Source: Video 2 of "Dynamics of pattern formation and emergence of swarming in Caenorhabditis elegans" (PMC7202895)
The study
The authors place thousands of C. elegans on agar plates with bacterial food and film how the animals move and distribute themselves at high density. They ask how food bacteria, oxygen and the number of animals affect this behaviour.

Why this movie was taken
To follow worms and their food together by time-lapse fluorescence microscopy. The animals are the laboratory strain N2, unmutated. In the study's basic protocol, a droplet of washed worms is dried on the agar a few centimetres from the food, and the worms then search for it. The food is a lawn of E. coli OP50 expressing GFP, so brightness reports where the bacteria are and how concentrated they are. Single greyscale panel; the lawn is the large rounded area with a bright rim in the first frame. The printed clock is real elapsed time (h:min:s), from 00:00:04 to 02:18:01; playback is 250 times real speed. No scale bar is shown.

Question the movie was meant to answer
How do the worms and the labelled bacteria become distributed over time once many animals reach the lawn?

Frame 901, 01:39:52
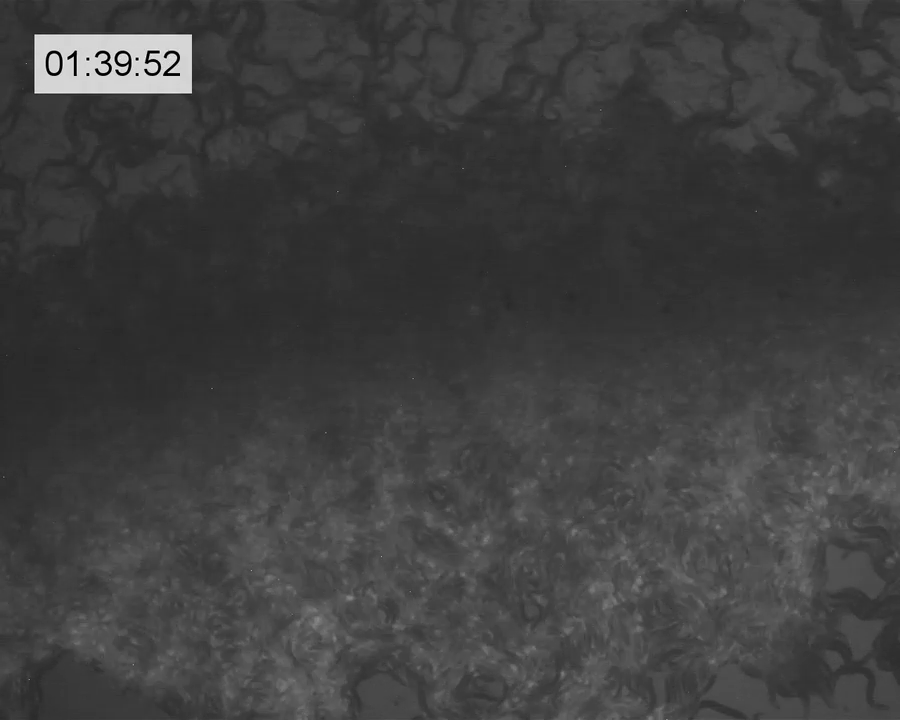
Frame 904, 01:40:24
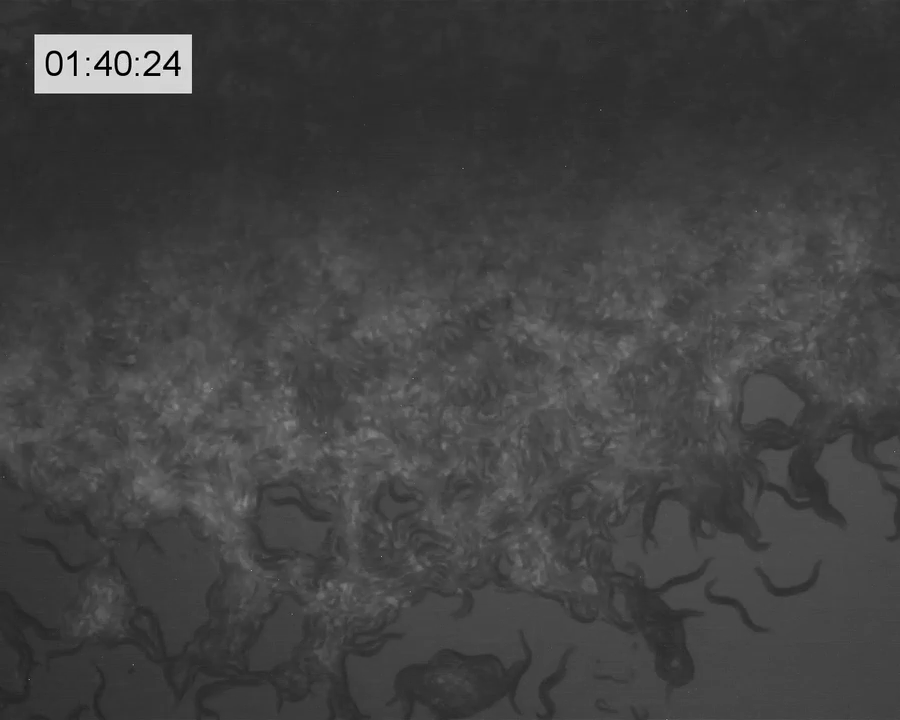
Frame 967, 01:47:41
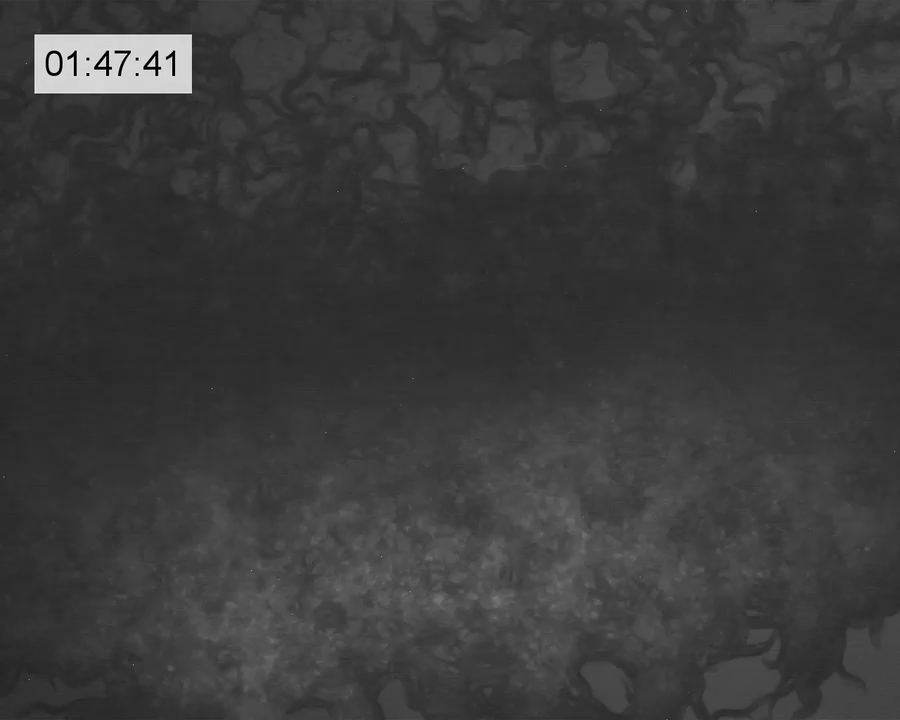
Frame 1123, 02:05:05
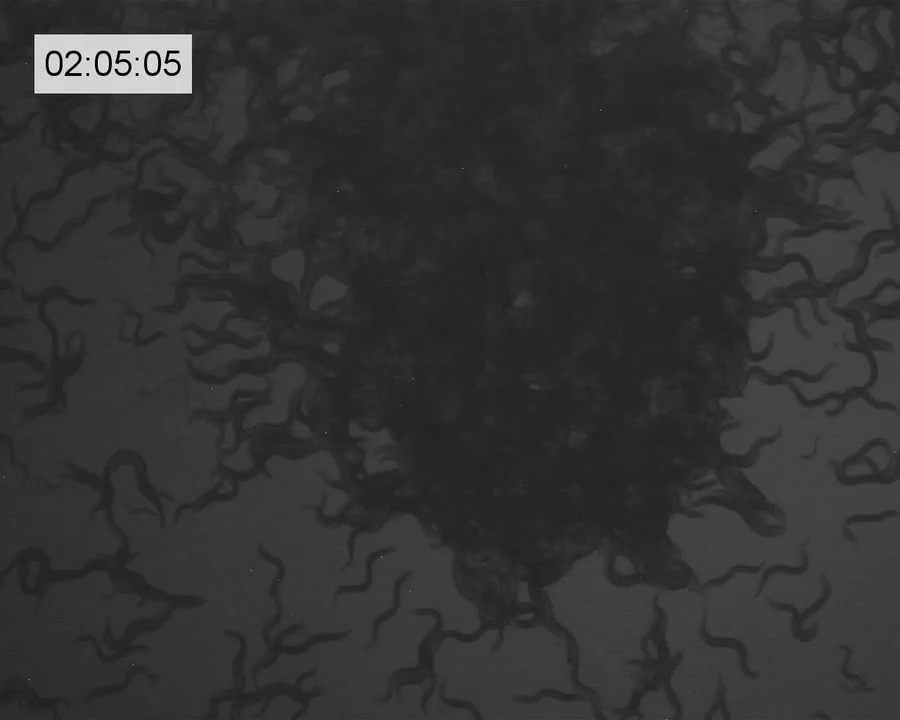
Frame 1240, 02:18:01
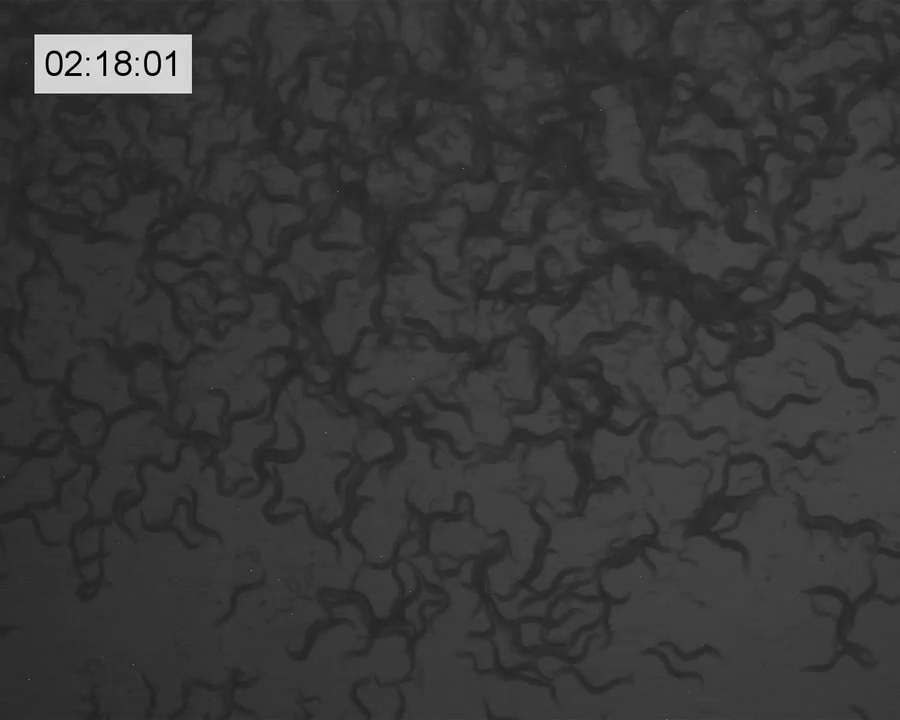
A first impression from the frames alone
The swarm stops travelling while it still holds food, once depleted worms surround that food on every side. Frames: for an hour the GFP-rich zone lies at the leading side and moves forward. After about 01:47:41 dark worms also border it at the flanks and leading edge. The patch then stays roughly in place and shrinks toward its centre (01:49:58, 01:54:25, 01:58:21) until it vanishes. Inference: translation may need a front-to-rear difference in food or oxygen, not just the presence of food. When the pattern becomes roughly radial, net movement ends and the crowd eats in place. This goes beyond the notes, which describe only shrinkage and breakup.

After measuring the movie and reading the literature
The swarm's apparent halt is camera repositioning
The last glowing patch of bacteria does become ringed by dimmer worms, but it mainly looks parked because the field of view was moved along with it; after correction, the crowd's front keeps advancing, perhaps with a short slowing, until the food is gone.

The first reader saw a worm swarm that seemed to park and eat its last food in place once hungry worms surrounded it. Half of that is right. From about 1:48 the glowing bacterial patch is bordered by dimmer worms at its flanks and leading edge as well as behind, and it fades until gone by about 2:02. The one other GFP swarm opened, npr-1, shows the same.

The limits come first. No mark on the plate could be followed, so movement of the field was inferred from the crowd's own outline, and the front is often cut off by the image edge. Whole-pattern drift in three of three short fixed views between frames 1012 and 1060 was slow, and the food's rear edge moved at about half its earlier speed in one of them. A temporary slowing is quite possible.

A lasting halt is not supported. Between frames 979 and 1099 the field was shifted seven times along the swarm's path, 528 pixels in an image 720 high. A second test on the leading half reproduced seven of seven shifts within 8 pixels; the loose rear half disagreed at two of seven. In plate coordinates the crowd's leading edge advances about 430 pixels over that interval. Without any correction, five of seven brief same-view pairs show the front moving forward.

The proposed cause also fails on geometry. In all eight frames where both distances were measurable, the brightest food lay much nearer the front (156-196 pixels) than the rear of the dense band (366-518 pixels), so front-rear symmetry was not reached. The npr-1 swarm keeps advancing as its food fades, and the swarm in Video 1 keeps moving after being recentred near the end of its lawn. A lasting halt is therefore seen in none of two other movies.

The paper already holds most of the biology: a food gradient precedes motility and small clusters with symmetric food form no gradient. Its velocity plot marks the end of the lawn and shows speed roughly halving, then rising, before dissociation. Ding and colleagues report clusters moving until food is completely depleted, then dispersing.

Seen: the ring, the field moves, the continuing front. Untested: why the ring forms, any role of oxygen, and whether internal food sets the speed. The claim that surrounded food stops a swarm should not go forward.

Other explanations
1) Real halt from radial food symmetry (about 5%). For: slow drift in 3 of 3 fixed fields at 1012-1060. Against: 7 of 7 field moves on the leading half, continued front advance, persistent front-rear asymmetry, continued movement in 2 of 2 other movies. The decisive experiment, food placed centrally in a swarm, cannot be run.
2) Temporary slowing around lawn end or early ringing, without a halt (about 40%; compatible with the best explanation). For: fixed-field drift above; GFP rear about 13 px/min at 1012-1030; front nearly flat, 1775 to 1786, at 904-940 by a rough edge method; npr-1 front median flat at 3105-3313, though its tip creeps forward by eye; the paper's velocity falls after 'End of the lawn' then rises. Against: GFP rear 25.6 px/min at 100-107.5 min; corrected front slope 28.5 px/min over 109-119 min.
3) Apparent advance from rear shedding or patch shrinkage alone (about 10%). For: the rear loosens, and a shrinking patch moves its own rear edge. Against: the crowd's leading edge advances.
4) Exposure or focus change mimicking the rim (about 5%). For: overall dimming. Against: bare agar stays brighter than the rim in the same frames, and the ring recurs in npr-1.

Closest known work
Nearest: PMC7202895 (source, opened): same kind of swarm, gradient before motility, symmetric small clusters, and post-lawn slowing then renewed speed plotted; it does not describe a ringed last patch. PMC6522220 (opened, keyword passages): npr-1 clusters move at steady speed, starting at about local food depletion, until complete depletion, then disperse; no labelled food, far fewer worms. PMC13252393 (opened, keyword passages; 2026 preprint): large travelling consumption waves modelled with food chemotaxis for directed advance; no halt with centred food in the passages read. Left as new: only the descriptive note that the last food patch becomes ringed, seen in 2 of 2 GFP swarms.

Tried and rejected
Automated GFP centroids rejected: the mask confused agar with GFP and the patch was clipped. GFP peak and rear values after about 119 min rejected: contrast near zero; only the front is used there. Whole-pattern drift in fixed fields kept as contrary evidence; the 57.8 px/min value at 1063-1081 rejected in my favour, because it needs a 56-px sideways shift and differs from 10.5 in a check. Upper-half registration at 1099 (+80 px) judged uninformative (0.67 vs 0.63). First Video 1 segmentation returned nothing, replaced in a check. A dark speck near (510, 365) is fixed to the camera and cannot mark the plate. First jump script failed.

